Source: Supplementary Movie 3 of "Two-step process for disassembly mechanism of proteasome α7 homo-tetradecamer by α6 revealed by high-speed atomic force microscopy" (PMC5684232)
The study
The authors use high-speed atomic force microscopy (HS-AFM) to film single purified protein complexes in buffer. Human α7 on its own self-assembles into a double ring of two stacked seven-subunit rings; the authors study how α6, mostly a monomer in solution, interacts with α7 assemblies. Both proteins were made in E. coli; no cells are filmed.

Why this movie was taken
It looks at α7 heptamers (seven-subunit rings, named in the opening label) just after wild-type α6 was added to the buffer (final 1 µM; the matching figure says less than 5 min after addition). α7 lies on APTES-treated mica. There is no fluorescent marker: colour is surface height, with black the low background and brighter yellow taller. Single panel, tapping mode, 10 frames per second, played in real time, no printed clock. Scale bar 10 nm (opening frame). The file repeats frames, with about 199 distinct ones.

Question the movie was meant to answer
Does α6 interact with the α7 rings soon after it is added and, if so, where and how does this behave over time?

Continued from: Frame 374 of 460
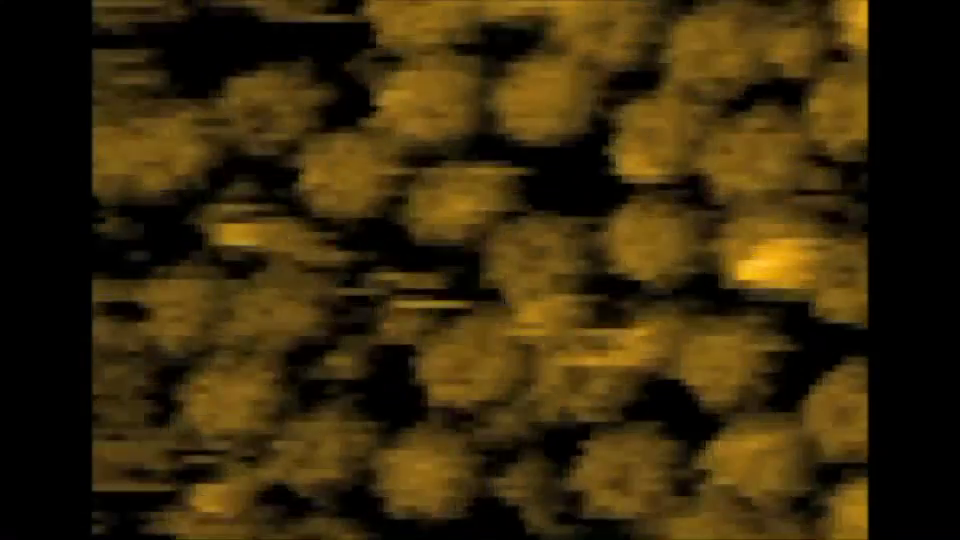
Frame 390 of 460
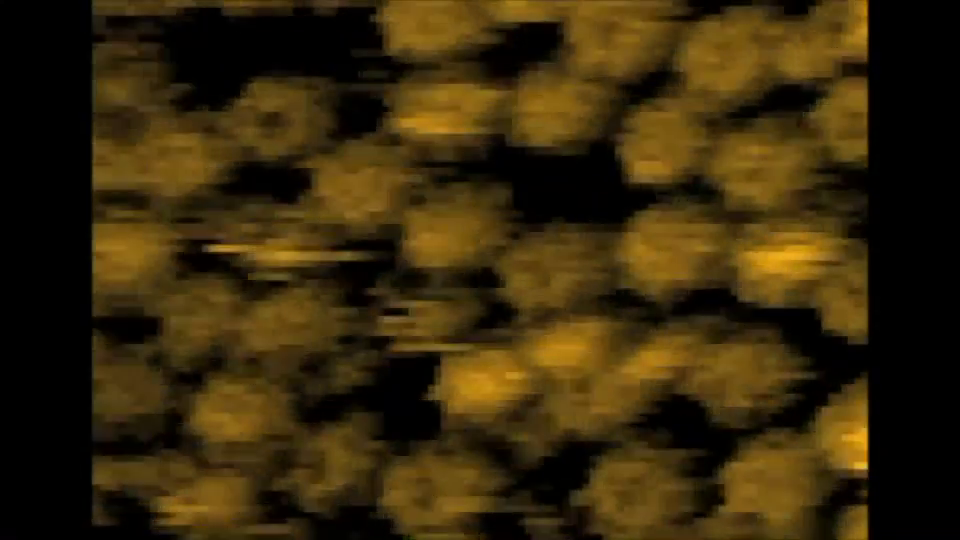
Α6 appears to return to an α7 ring it had held for about ten seconds, the one just below the centre of the field. The ring is plain at first, bare of a tall cap for about 2 s since its earlier one left, then carries a compact cap that holds its place over several scans to the end. A tip disturbance crosses this ring just as the cap appears, so the tip may have delivered the material, but the cap's persistence argues against a simple scan artefact. In the next scan the heptamer to its right flashes taller still, then sinks to an uneven, raised face, and the crowded junction between them stays raised; mobile α6, α6 wedged between heptamers or shifted α7 could explain this.

The right-hand cap survives the disturbance, but its height and shape fluctuate from scan to scan, as expected of an α6 that rocks or shifts while staying bound. In the last scan, a right-edge ring that had shown an open pore gains height on part of its face; this cannot yet be called stable binding. The upper-central ring remains filled.

The raised left particle briefly becomes compact, then streaks again, so it remains mobile, weakly held material.

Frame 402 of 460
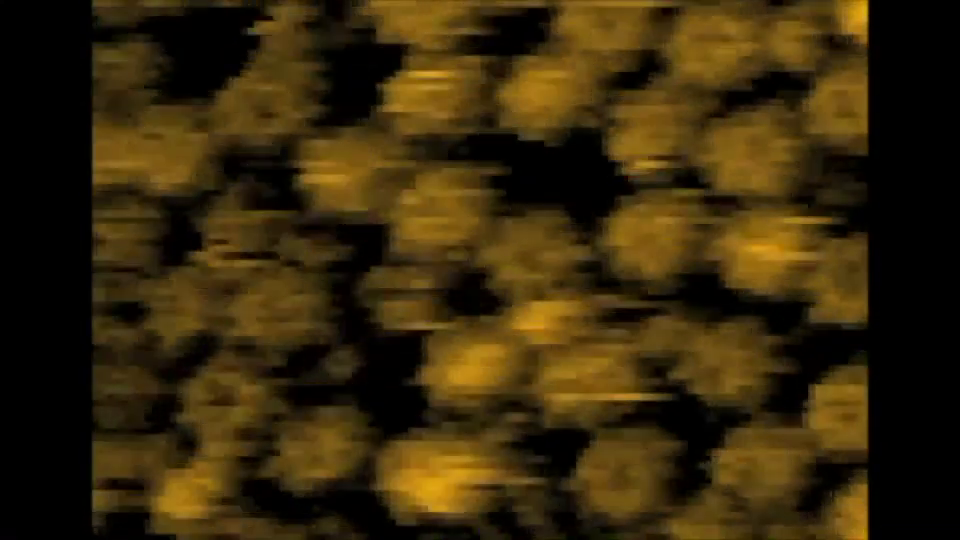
Α6 is now making several very short visits to α7, with rings raised for a single scan and lower again in the next. Two right-edge rings each flash tall and recover. Then, below and left of the upper-central ring, a heptamer gains a tall cap cut off straight along a scan line, so α6 probably arrived or left while that ring was being scanned. The upper-central ring, already filled, is capped almost as briefly and falls back to its intermediate height with the pore still hidden, so a second molecule may have landed on an occupied ring, or one α6 may have risen and settled. At real-time playback these contacts last roughly a tenth or two of a second, though the tip could shorten them or drop off loose material. Successive flashes on different rings could be one hopping α6, but separate molecules fit equally well.

The cap just below centre persists, while the right-hand cap sinks close to ring height and partly regains it, consistent with a shifting or rebinding α6. A bottom ring is newly capped in the last scan only. The crowded junction now resolves into a ring with a compact peak beside it, so those heptamers had not fused. The raised left particle ends low, its mobile material gone.

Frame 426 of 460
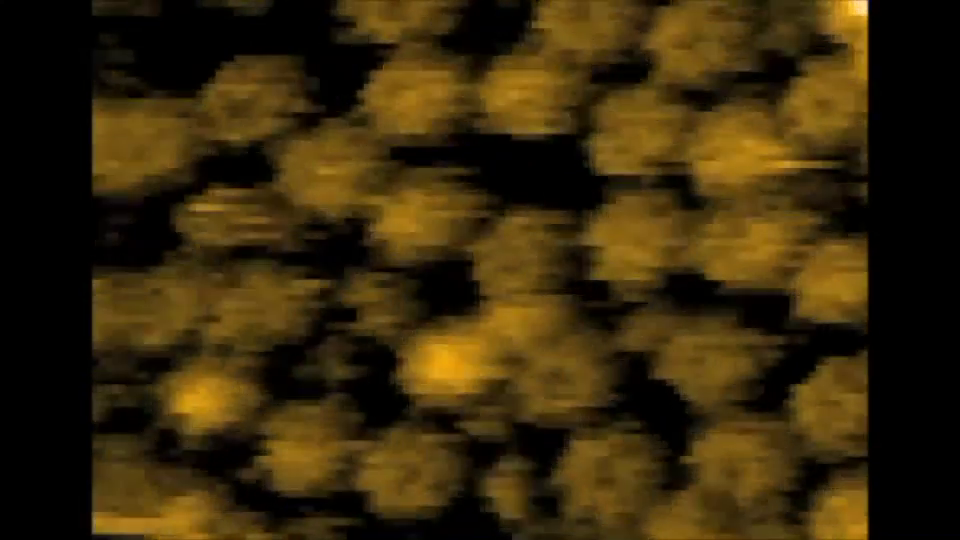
Α6 is exchanging between α7 rings at very different rates. The right-hand ring loses its long-fluctuating cap around a strong tip disturbance and stays near plain height, while the ring just above it, previously open-pored, becomes capped in the same period and then flattens unevenly. A short hop by one α6 is possible, but independent release and capture, perhaps helped by the tip, fit too.

The bottom ring's new cap proves brief, giving way to an open pore. An upper-left ring is tall for only about two scans before its pore returns. Late on, the lower-left ring that had held a cap for about 11 s, and whose pore has since reopened, is capped again in a single scan and holds that cap to the end. This is a good case of rebinding, since no field-wide disturbance precedes it, although a bright streak crosses the mobile left particle earlier in that scan.

The cap just below centre survives throughout, so the tip does not strip every contact. Beside it, the junction peak sinks to a low shoulder, while the adjoining heptamer shows its pore, so that wedged material was reversible. The vacated rings remain intact, again favouring surface docking over subunit replacement.

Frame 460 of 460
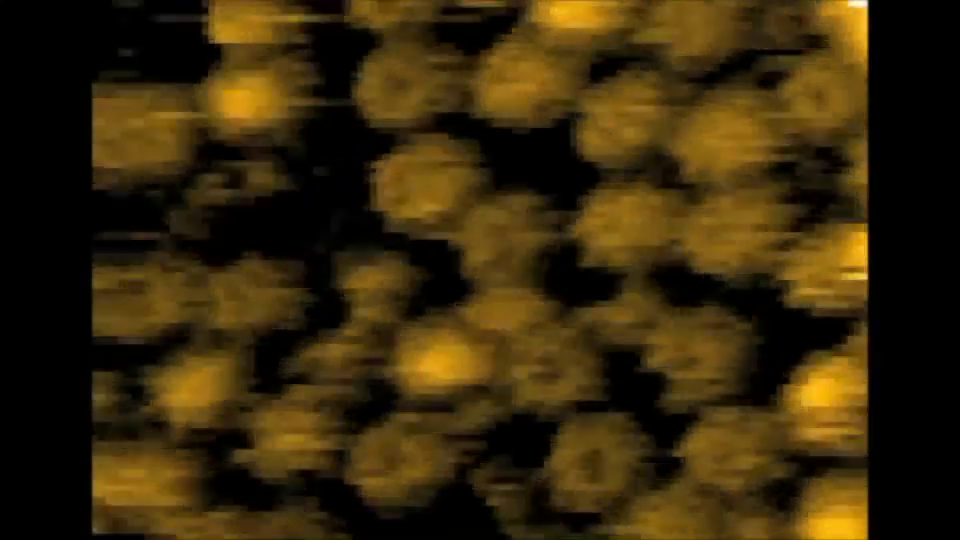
Α6 is still arriving on α7 faces as the movie ends, so exchange continues rather than settling into a stable complex. The ring at the top gains a cap around mid-interval and keeps it. A right-edge ring, open-pored until late, is then capped and grows taller, while the upper-left ring keeps its pore until the last scan, when a compact cap hides it; that dwell is unknown. A field-wide tip disturbance shortly precedes the first arrival, so delivery by the tip is possible. The cap just below centre stays, and the lower-left one survives somewhat lower. The upper-central ring empties early, its pore open again after about 3 s filled.

One whole α7 particle, up and left of the central ring, vanishes within about two scans, leaving bare mica. It carried no tall cap just before. Bright streaks cross it in the scan in which it goes, as a very tall object appears at the right edge, and its neighbour is undisturbed, so removal by the tip or desorption is likelier than dismantling by α6. The mobile left particle also fades to a remnant.

Overall, the movie supports reversible docking with widely varying dwell times, though height alone cannot identify each cap as α6.

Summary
Human α7 self-assembles into seven-subunit rings, and freshly added α6 appears to dock on their exposed faces and leave again. The live scans last roughly 20 s in real time (0.1 s per scan), so one frame number is about 0.05 s. The opening scan is held until live scans fade in from about frame 64, and shows no kinetics. At frame 112, compact caps landed over open pores on two rings in the same scan, while neighbouring rings kept their height.

Some contacts were long: the upper-right cap stayed until about 292 (9 s), the lower-left one until about 340 (11 s), and one just below centre from 128 to 338 (10 s). The lower-left and below-centre rings were later capped again, at 422 and 378, and the right-hand ring was recapped at 314. Around 20 other visits lasted only one or two scans, on about a dozen rings, from frame 122 to 416. A third state was lower than a cap but hid the pore: an upper-left ring filled at 234 and reopened by 366. At frame 460, a few rings carried caps and many were bare, so exchange was continuing. Rings generally stayed intact. One particle vanished near 452, under tip streaks.

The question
Partly. The movie supports α6 interacting with α7 rings soon after addition, mainly on the exposed face, often over or beside the pore, and reversibly. Frames 112-128 show arrivals, 160-180 three visits to one ring, 188-342 staggered release, and 314-422 rebinding on vacated rings. The rings keep their outlines and pores after caps leave, which favours docking over subunit replacement. This fits other work: mixing gives a 1:7 α6-α7 complex (PMC4677347), and α6 is reported to end up in the central pore of a single α7 ring (PMC6539845, PMC8123668). The companion movie 20 min after addition shows many more rings with a compact central peak.

It is only partial because α6 is unlabelled, and tip disturbances accompany some arrivals and losses. The companion α7-only movie shows a double ring splitting into single rings on this surface and no caps afterwards, but it covers a few rings for a few seconds at 1 fps. Tip blur prevents assigning a subunit. Events shorter than a scan, and true solution rates, are not resolved.

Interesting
1. Dwell times span about 0.1 s to 11 s, and long and short visits occur side by side, sometimes on one ring. α6 may dock in weak and strong modes, or some caps may hold several molecules. Confidence is moderate for the spread and low for the cause. Compare dwell-time distributions across α6 concentrations and tapping forces, with an α7-only control at 10 fps.

2. Rings can sit for seconds at an intermediate height with the pore hidden (upper-left ring, 234-364; upper-central, 364-428; ring below the upper-right cap, 216-252), then reopen. α6 may settle into the pore between or after face contacts. Confidence is moderate for the state and low for the cause, because ring tilt could look similar. Compare height profiles across these rings with a pore-blocked α7, at several forces.

3. Some losses and gains on neighbouring rings fall within a scan of each other: the ring below the upper-right cap and the central ring (254-256), and the upper-left and upper-central rings (364-366). α6 might hop between crowded heptamers, which would slow its escape. Confidence is low, since many events occur and some will coincide by chance. Test whether neighbour capture after release exceeds chance, and compare sparse with crowded α7.

